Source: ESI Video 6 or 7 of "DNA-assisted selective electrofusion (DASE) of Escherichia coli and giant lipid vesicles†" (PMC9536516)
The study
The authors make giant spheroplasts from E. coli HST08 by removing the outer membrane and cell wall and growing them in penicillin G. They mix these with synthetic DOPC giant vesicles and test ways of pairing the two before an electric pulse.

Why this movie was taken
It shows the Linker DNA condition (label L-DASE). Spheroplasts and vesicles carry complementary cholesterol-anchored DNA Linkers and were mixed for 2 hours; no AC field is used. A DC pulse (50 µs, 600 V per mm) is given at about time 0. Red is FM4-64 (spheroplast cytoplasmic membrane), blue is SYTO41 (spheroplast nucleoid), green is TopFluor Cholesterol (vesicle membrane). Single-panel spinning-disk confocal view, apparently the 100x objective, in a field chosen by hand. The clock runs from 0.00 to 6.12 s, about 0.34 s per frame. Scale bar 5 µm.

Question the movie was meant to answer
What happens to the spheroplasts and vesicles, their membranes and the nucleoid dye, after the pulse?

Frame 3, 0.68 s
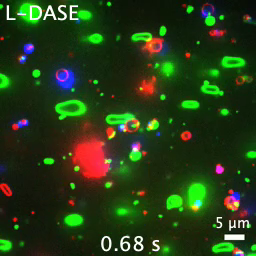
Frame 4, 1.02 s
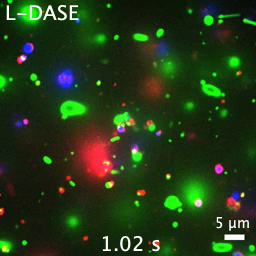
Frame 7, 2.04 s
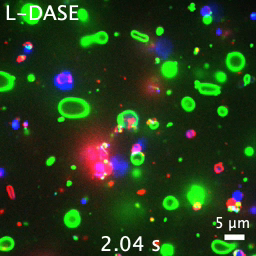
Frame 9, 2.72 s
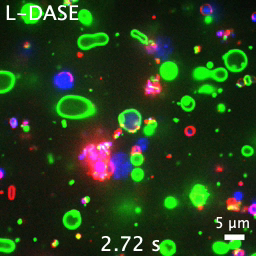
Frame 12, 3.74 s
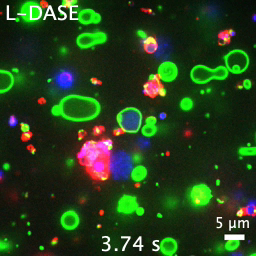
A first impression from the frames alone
Some spheroplasts seem to release DNA 1 to 2 s after the 50 µs pulse, not during it. Seen: the small docked spheroplast still shows SYTO41 on its FM4-64 body through 1.70 s. A separate SYTO41 cloud appears beside it at 2.04 s. From 2.04 to 3.06 s the body turns from mixed SYTO41/FM4-64 to nearly FM4-64 only, and then it is hardly visible. At the clump, SYTO41 rises from 1.02 to 1.70 s while focus is nearly steady. The solitary spheroplast already has its cloud at 0.68 s. Inference: there may be two release modes, prompt ejection through a large pore and delayed bursting as a leaky cell swells. Delayed colloid-osmotic lysis after poration is known in other cells. Delayed release would leave time for a contact to widen before the DNA is lost. The refocus at 2.04 s is the main confound.

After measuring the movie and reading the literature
Apparent late DNA release coincides with refocusing
At both places where bacterial DNA seemed to escape one to two seconds after an electric pulse, the DNA cloud became bright just as the microscope refocused, so this movie cannot show that the escape was late.

A brief electric pulse makes holes in a wall-less bacterium, and its chromosome can spill out. The first reader proposed that some spheroplasts hold their DNA for 1-2 s and then burst. The needed test, the release time at steady focus or in a z-stack, cannot be run on this movie. What can be tested is whether the late cloud can be separated from focus. It cannot.

The pictures are as described: a SYTO41 cloud appears beside the docked spheroplast at 2.04 s and the body then loses its blue. But the field defocuses in the pulse frame and snaps back in frame 7: green sharpness goes 120, 83, 68, 67, 68, 101. In frame 7 red is still defocused while green and blue are refocused. At 2 of 2 disputed sites the largest blue gain is in that frame. As focus moves on, the docked vesicle goes from ring to cap to blur while the body fades.

Blue is already raised in frame 3 at 3 of 3 measured sites. The clump site doubles from 20 to 44, the solitary cloud goes from 195 to 401 px, and the docked site shows a sided excess of 12.8 (s.e. 4.0). This favours prompt onset.

Several measurements go the other way. The docked excess is gone by frame 6; a control spot above also brightens in frame 3, from 42 to 91; the docked core stays bright to frame 8 and then loses blue before red; clump blue climbs 56, 78, 104 in frames 4-6. The docked vesicle's section grows over those frames, so focus is not fixed, but slow outflow remains possible. I claim prompt onset as likely, not complete prompt emptying.

In Z-DASE, with milder focus change, 4 of 4 cloud sites make about half or more of their rise in the pulse frame: 10 to 61, 26 to 89 (then 114), 65 to 125 (then 138), and 14 to 27 (then 40). In two NSE movies, 2 of 5 spheroplasts change in the first post-pulse image, 2 one frame later and 1 two frames later. A short stagger is therefore seen, its cause untested; a 1-2 s delay appears in 0 of these 3 movies.

The paper prints this field in Fig. 5 and profiles only the fused pair in Fig. S4. My searches found swelling and lysis papers in other systems. The delayed mode is most likely a focus artefact.

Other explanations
(a) True delayed bursting at 1-2 s in the docked spheroplast or clump: about 10%. For: the docked core keeps its blue to frame 8, then blue/red falls 1.22, 0.79, 0.69, 0.63; the clump rises 56 to 104 in frames 4-6. Against: coincident refocus, signal at the clump by frame 3, no late gain in the docked cloud as the body fades, 0 of 3 other movies. 
(b) Prompt onset, then outflow or unfolding for about a second: about 20%. It fits the clump rise, the bright core and the elongated body-to-cloud blue in frames 7-8. A cloud drifting or growing into the plane gives the same trace. 
(c) Short stagger between spheroplasts, which can coexist with any of these: seen in 3 of 5 NSE spheroplasts (one or two frames, roughly 0.3-0.9 s; examples 250 to 103 in frame 8; 210, 196, 115 in frame 9; 88 to 23 in frame 8). That field drifts and the cause is untested. 
(d) Bleaching cannot make a cloud appear.

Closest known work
PMC9536516 (opened) is nearest: the same movie, nucleoid spreading into hybrids by 1.7-3.4 s. Left over: unfused spheroplasts' clouds and their timing, which this movie does not resolve. 
PMC4167692 (opened in passages): HeLa-vesicle electrofusion; same procedure kind, no DNA loss timing found. 
PMC4834629 (search summary only): explosive lysis in Pseudomonas releases cell contents; different organism and trigger. 
PMC12868620 and PMC10310692 (search summaries only): osmotic swelling or osmotic shock with pulsed fields in urothelial cells and yeast. 
PMC11164401 (search summary only): rupture and fusion kinetics of vesicles under DC pulses. 
Colloid-osmotic lysis after poration is background knowledge, not tested here.

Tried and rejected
Total blue in a box as a DNA amount: it rises 27.7 to 40.0 at the docked site on refocus, so it follows focus. Automatic tracking of all blue spots: it swaps neighbours and loses the right-hand NSE cell after frame 8, so only tracks checked by eye were used. Whole-frame blue differences as a release clock: dominated by focus and drift. Repeated frames: none; all differ.

